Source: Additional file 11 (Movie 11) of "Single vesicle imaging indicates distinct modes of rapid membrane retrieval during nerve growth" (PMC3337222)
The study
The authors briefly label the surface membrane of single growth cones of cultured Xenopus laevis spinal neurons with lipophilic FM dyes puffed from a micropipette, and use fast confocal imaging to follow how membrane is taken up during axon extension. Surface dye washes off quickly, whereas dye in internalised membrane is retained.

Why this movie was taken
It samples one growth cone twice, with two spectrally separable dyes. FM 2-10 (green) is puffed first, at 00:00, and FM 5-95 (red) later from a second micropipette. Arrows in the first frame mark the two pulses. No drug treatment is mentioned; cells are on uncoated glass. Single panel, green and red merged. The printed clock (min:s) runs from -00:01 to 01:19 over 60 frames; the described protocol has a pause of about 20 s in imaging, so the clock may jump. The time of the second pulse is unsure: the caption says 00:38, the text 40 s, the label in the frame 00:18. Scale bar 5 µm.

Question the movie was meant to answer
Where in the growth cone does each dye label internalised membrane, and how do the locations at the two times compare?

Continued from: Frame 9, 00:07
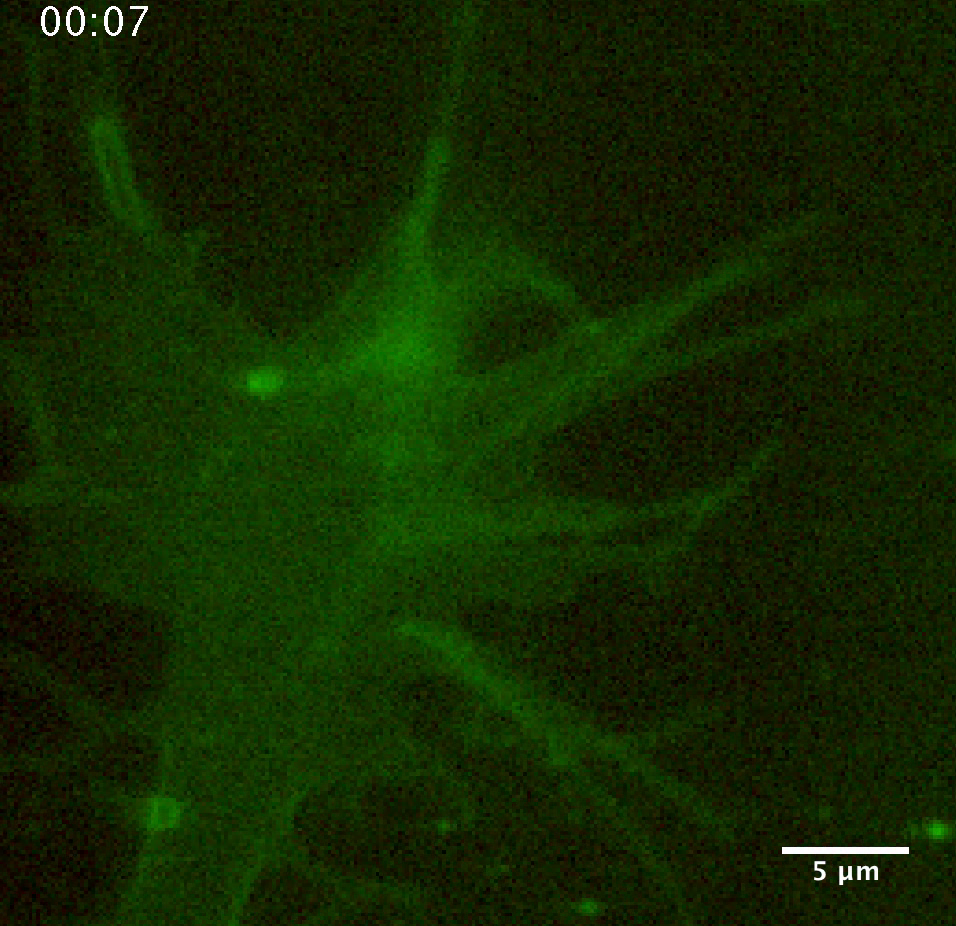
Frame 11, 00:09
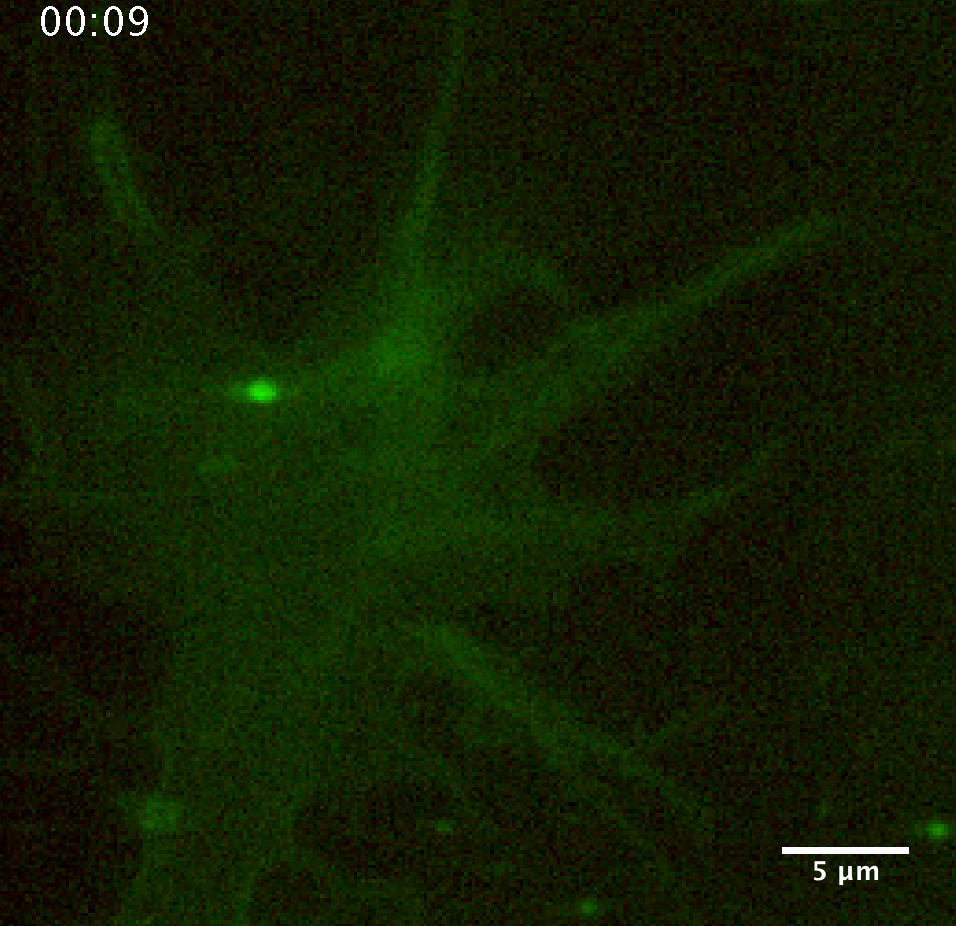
The lamellar-edge body now shows the strongest evidence yet of internalised membrane. It brightens and tightens into a compact oval while the surrounding lamella, axon and filopodia keep losing FM 2-10. With no new dye arriving, a folding or shrinking compartment could concentrate what it holds, although settling into focus would also brighten it. A sealed or nearly sealed macropinosome fits better than a freely draining fold, but scission is not resolved, and faint membrane still reaches toward the ridge.

It also moves about 0.4 µm further toward the central domain, in the same direction as before, while off-cell specks stay put. At roughly 0.2 µm/s this is faster than typical retrograde actin flow in other growth cones, so membrane recoil or motor transport may contribute.

A faint patch appears about 3 µm farther inward, possibly a second endosome or just a fold. The axon-edge body dims, suggesting that much of its membrane was still open to the medium, or that it has left focus.

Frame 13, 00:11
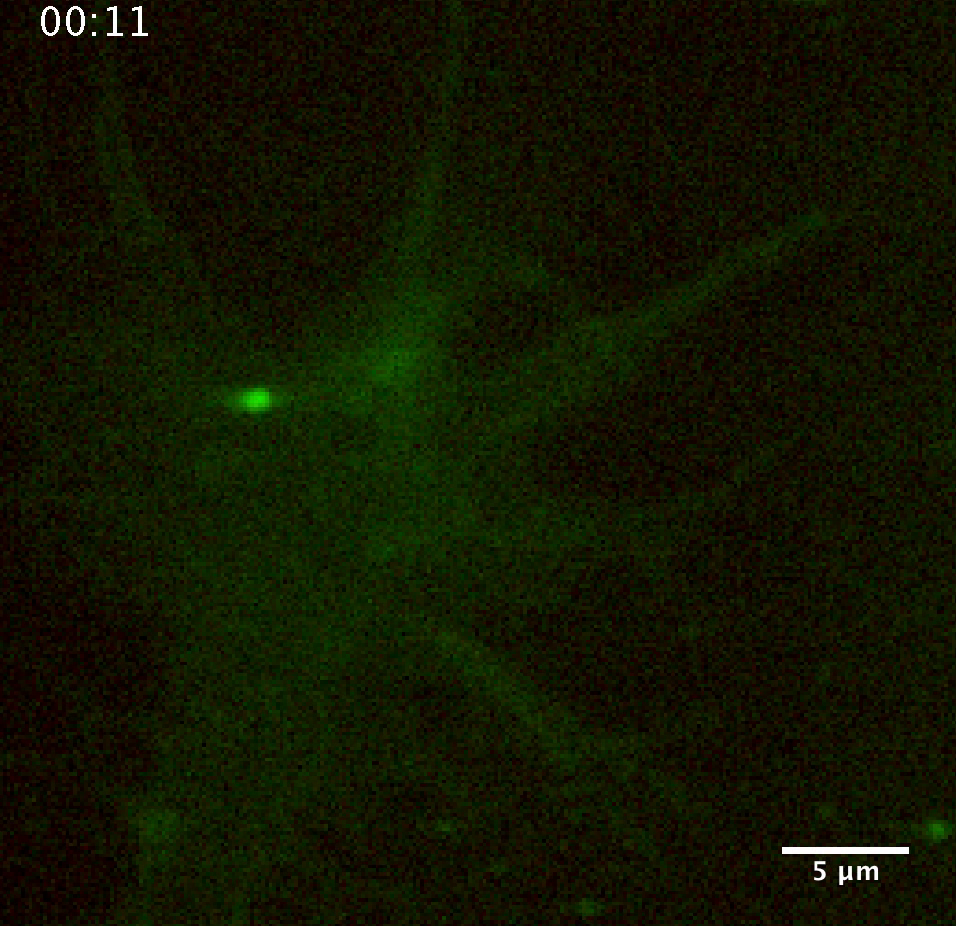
The growth cone keeps shedding FM 2-10 from its outer membrane, leaving the lamellar-edge body as the one compact store of dye. Axon, lamella and filopodia dim further, but this body stays bright, so little of its dye can reach the medium. A sealed macropinosome remains the best reading; a tight fold with a narrow opening is not excluded. The faint patch farther inward almost disappears, so it was probably a draining fold or moved out of focus, not a lasting endosome.

The body advances another 0.4 µm toward the axon at a steady pace, and the diffuse distal ridge shifts about as far in the same direction, while the lamellar margin beside the body, the tip of the long lateral filopodium and the off-cell specks hardly move. The two stores are therefore being carried inward through a periphery whose edge holds still, which points to retrograde actin flow or local contraction rather than recoil of the whole growth cone. Because they move together, a motor pulling on this one body is not needed. The pre-existing body at the axon's edge also shifts, but it has jumped back and forth by similar amounts, so it says little about this movement.

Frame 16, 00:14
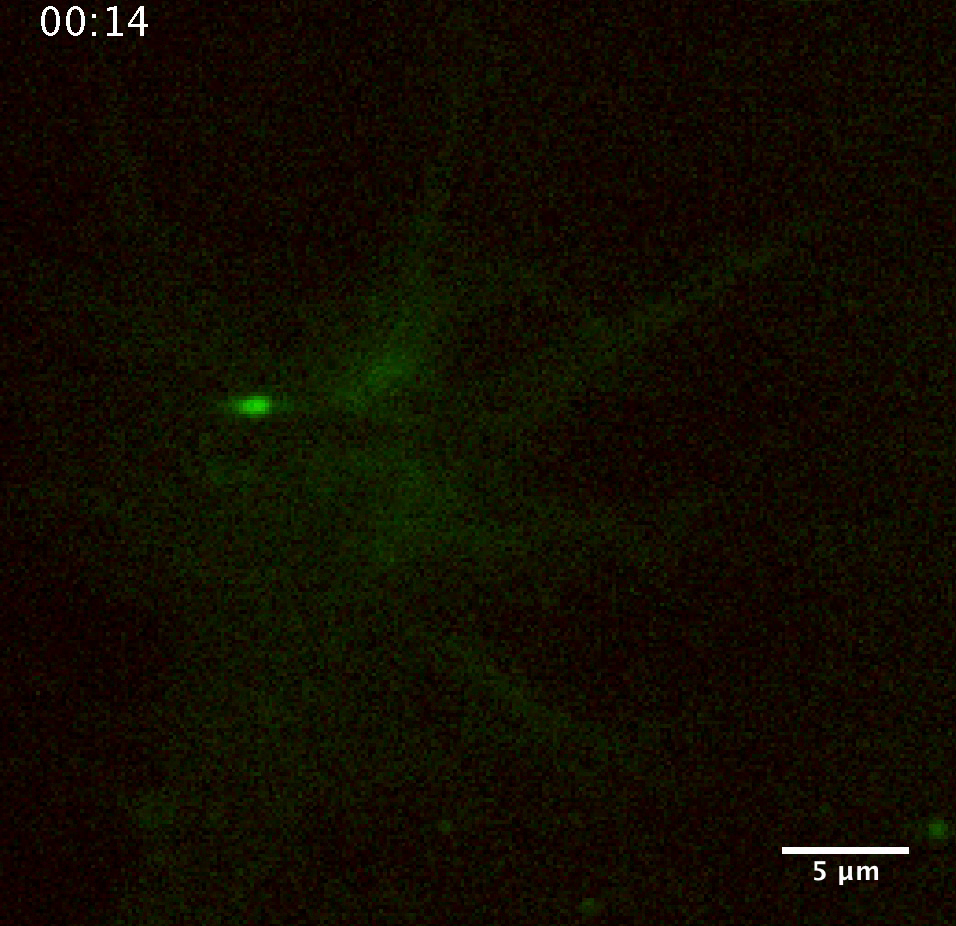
The growth cone has now cleared most FM 2-10 from its outer membrane, with axon, lamella and filopodia fading almost to background, while the lamellar-edge body stays bright and compact. That contrast further favours a sealed macropinosome over a draining fold. The body moves only about 0.2 µm toward the axon in 3 s, or 0.08 µm/s, so its inward drift has slowed by about half. That speed is within reach of retrograde actin flow, so the faster start may have included local contraction.

The distal ridge keeps shifting that way too, and its glow narrows to an oblique streak that outlasts nearby membrane. Some of its dye is therefore probably protected, in deep folds or unresolved endosomes.

The dim axon-edge body returns about 0.4 µm toward the growth cone, against the other two, so it is not moving with them. The faint inward patch is weakly visible again, so it may have left focus rather than drained. FM 5-95 has not arrived.

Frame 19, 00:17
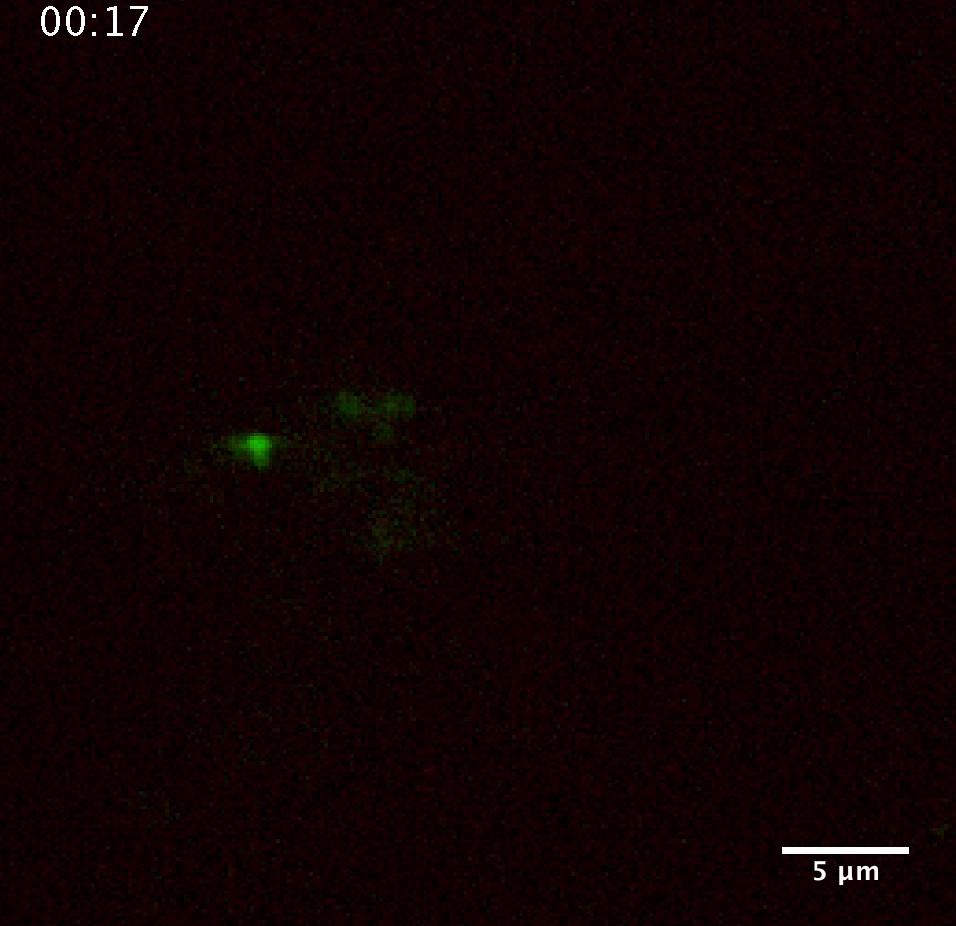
The growth cone's FM 2-10 is now confined to a few compact stores, the pattern expected once surface dye has washed off and internalised membrane keeps its label. Outline and filopodia vanish together between 00:15 and 00:16, far faster than the loss of under a quarter per second just before. The imaging pause of about 20 s therefore probably falls here without advancing the clock, which would reconcile a second pulse at 00:18 with the reported 38–40 s. Off-cell specks also dim, but roughly as far as 5–15 s more of their own steady fade would take them, so a change of focus is not needed.

The lamellar-edge body survives with a short tail toward the axon, strengthening the macropinosome reading. The distal ridge becomes a band, then two soft spots by 00:17, so part of what I took for folded surface was probably endocytic membrane.

The body lies about 1.4 µm and the former ridge about 1 µm nearer the axon, while the diffuse central patch shifts less and an off-cell speck stays in place. Over 20 s that is roughly 0.05–0.07 µm/s, continuing the slowed drift seen just before and compatible with retrograde actin flow carrying peripheral endosomes inward. FM 5-95 is still absent.

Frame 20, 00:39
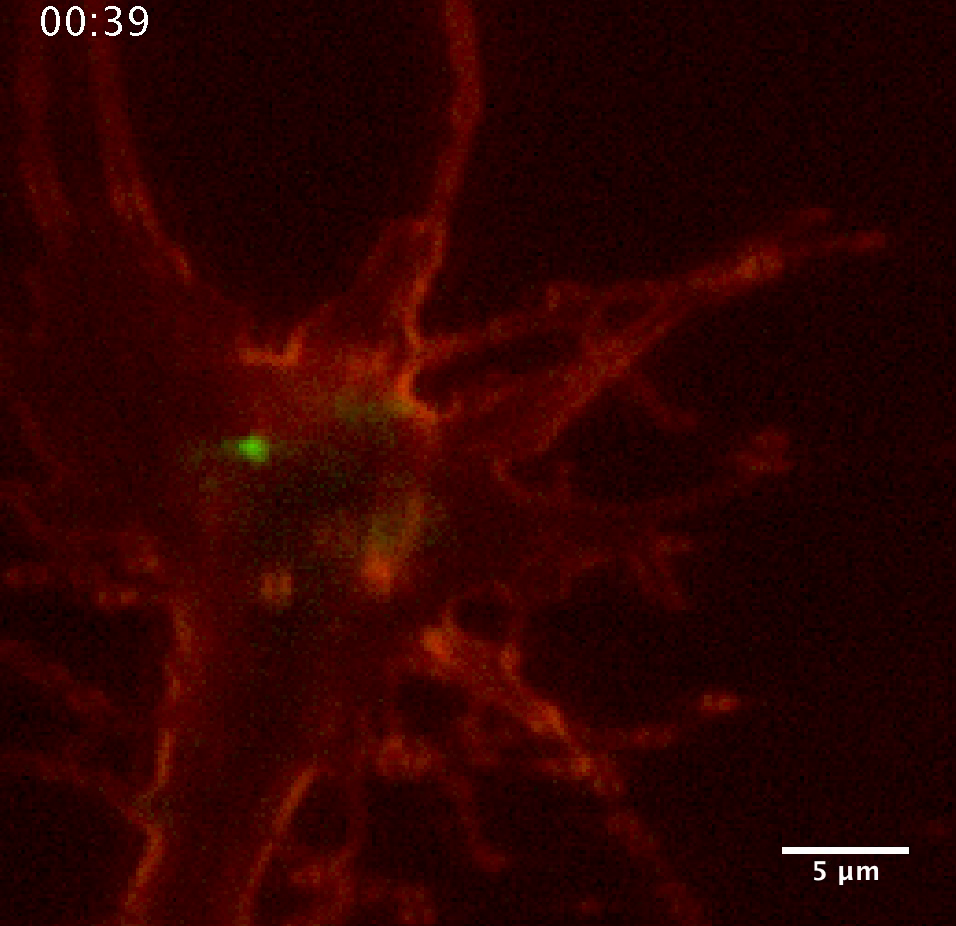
FM 5-95 has now labelled the growth cone's outer membrane, tracing axon, lamella and filopodia, while the compact FM 2-10 body remains bright and shows no more FM 5-95 than the lamella around it. A fold still open to the medium should have taken up the second dye, so this is the strongest evidence yet that the first pulse's membrane was sealed inside, probably as a macropinosome.

The body lies within about 0.2 µm of its place at 00:17, its short tail has almost gone, and the soft distal spots and central patch also keep their places. So little change across a 22 s jump in the clock, after the abrupt step at 00:15–00:16, supports a pause at that step; these two frames are then probably about a second apart, and the body's stillness between them does not mean it is anchored.

The two soft FM 2-10 spots from the former ridge persist, but the more distal abuts a bright FM 5-95 margin, so overlap there may be membrane above or below. Farther in, FM 5-95 spots lie beside the central FM 2-10 patch and near the axon neck; these are only candidate uptake sites before washout. Bright FM 5-95 also spills weakly into the FM 2-10 channel, so the central patch's apparent brightening is not new FM 2-10.

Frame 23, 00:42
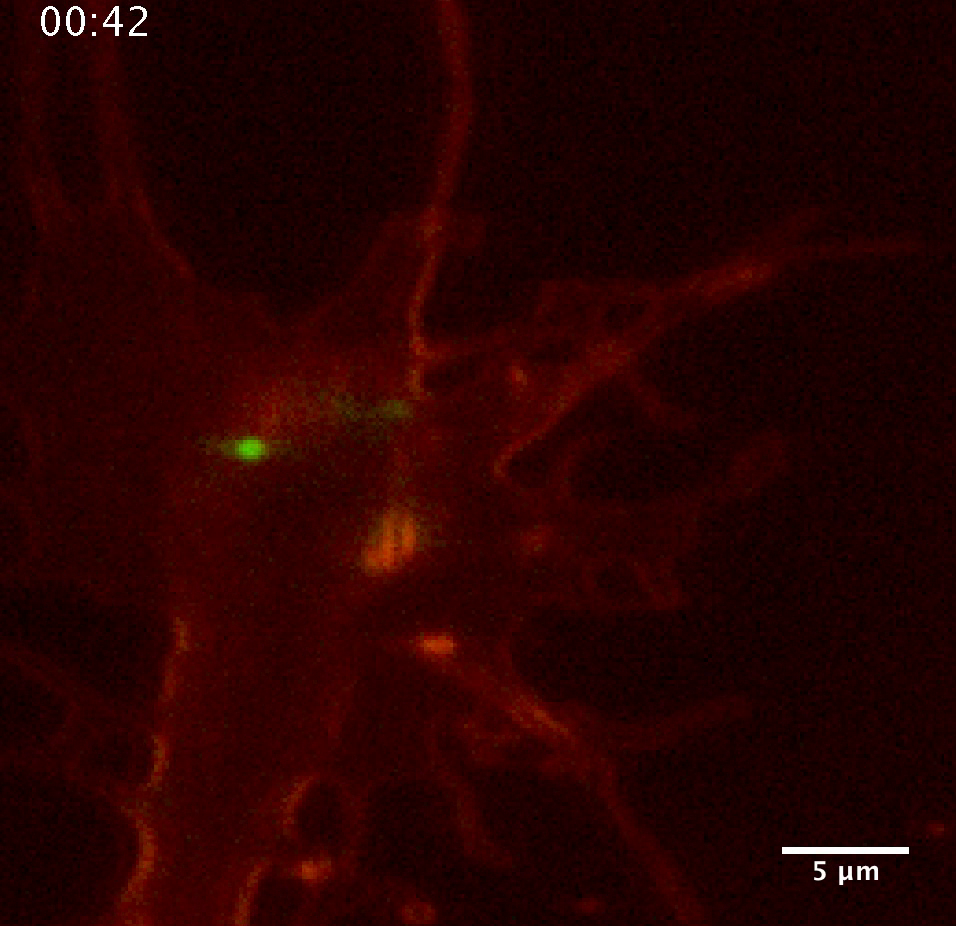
The growth cone is now shedding FM 5-95 from its outer membrane, much as it shed the first dye: axon, lamella and filopodia dim within about 2 s of their peak. Two sites resist. The streak beside the central FM 2-10 patch stays bright and shortens from roughly 4 to 3 µm, and a spot persists at the base of a lateral process. Either could be membrane closing into endosomes or folds unloading slowly. The neck spot has gone, so it probably drained or left focus.

The compact FM 2-10 body stays put and acquires no clear FM 5-95, again supporting a sealed compartment about 7 µm from the central streak. The soft distal spots also persist as adjacent FM 5-95 margin fades, so their earlier overlap was probably nearby surface. In the central patch much of the overlap is FM 5-95 spilling into the FM 2-10 channel, but about as much FM 2-10 remains beneath it as before the second pulse, so the streak does lie on or beside older retained membrane.

Filopodia beaded strongly at 00:39–00:40 and now taper again, as after the first puff. The response repeats in this cell, yet other growth cones in this study keep mostly smooth filopodia after one FM 5-95 puff, so dye insertion alone is unlikely to explain it; puff flow or this cell's weak adhesion may matter.

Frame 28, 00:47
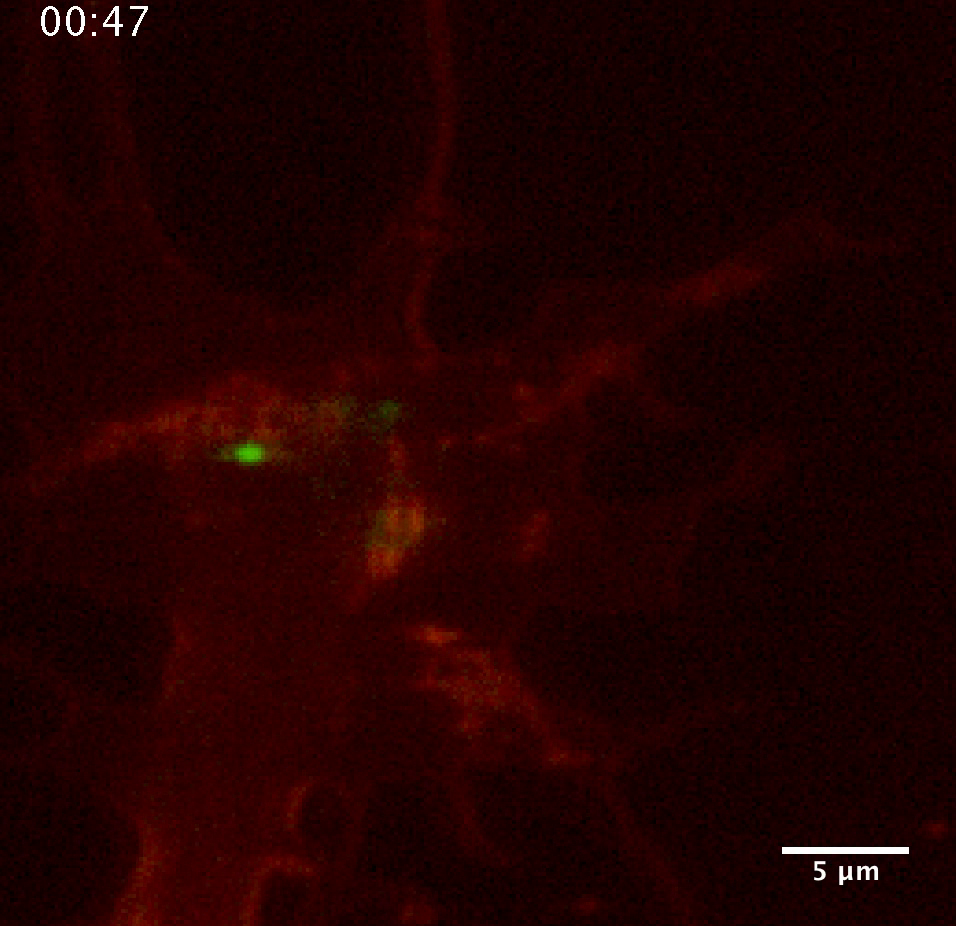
The growth cone's membrane is now being reorganised while FM 5-95 leaves the surface. Axon edges and filopodia fade, yet between 00:43 and 00:44 a band of FM 5-95 spreads sideways across the lamella, just distal to the compact FM 2-10 body. It reaches about 12 µm and turns grainy by 00:47. With no new dye evident, already labelled membrane is probably piling up in a ruffle or folding back; a focus shift is less likely because neighbouring structures stay put. The spot at the base of the lateral process likewise broadens into a mottled patch about 4 µm across, either small folds or clustered endosomes. Ruffles can precede macropinocytosis, but closure is not shown at either site.

The central streak dims only partly. FM 5-95 stays strongest at its axonward end while FM 2-10 lies more distally, so bleed-through alone cannot explain the overlap. The compact FM 2-10 body barely moves and still lacks clear FM 5-95, even beside the new band, again supporting a sealed compartment.

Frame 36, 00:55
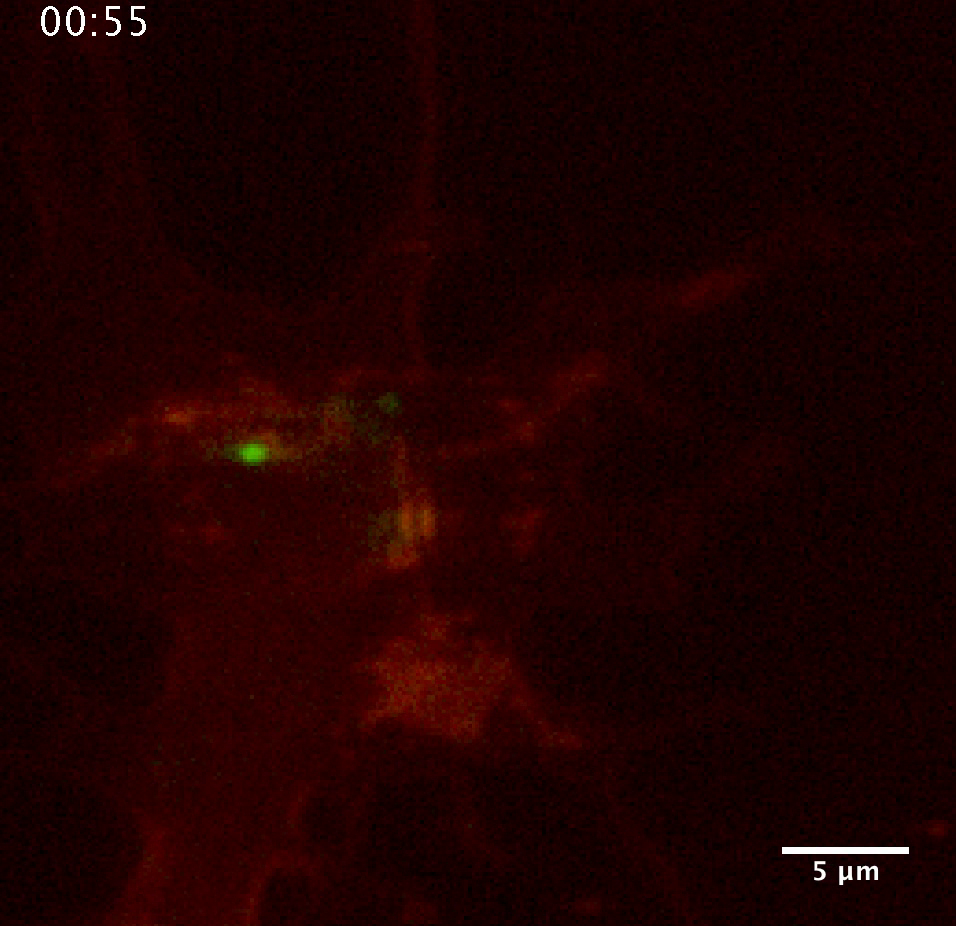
The growth cone is gathering FM 5-95-labelled membrane at the base of the lateral process even as the rest of its surface keeps losing dye. The mottled patch there spreads roughly 2 µm toward the axon, mostly between 00:48 and 00:53, then holds at about 6 µm across, and its signal above the surrounding surface more than doubles. With no new dye evident, labelled surface must be folding back and piling up, or rising into focus; closing endosomes would not add dye. The advance is fast for actin assembly alone.

The band near the compact FM 2-10 body divides in behaviour. Its thin sideways wing loses about half its signal, as draining surface membrane should, but the core beside the body turns into uneven grains and loses only about 15%, so some of that membrane may be protected. In other growth cones of this study, bright ridges labelled with FM 5-95 break up into discrete puncta; no separate puncta resolve here, so endosomes and tight folds both remain possible.

In the central streak, FM 5-95 persists mainly on the flank away from that body, with FM 2-10 beside it, so the two dyes probably occupy adjoining but distinct membrane. The compact body stays put and still lacks clear FM 5-95.

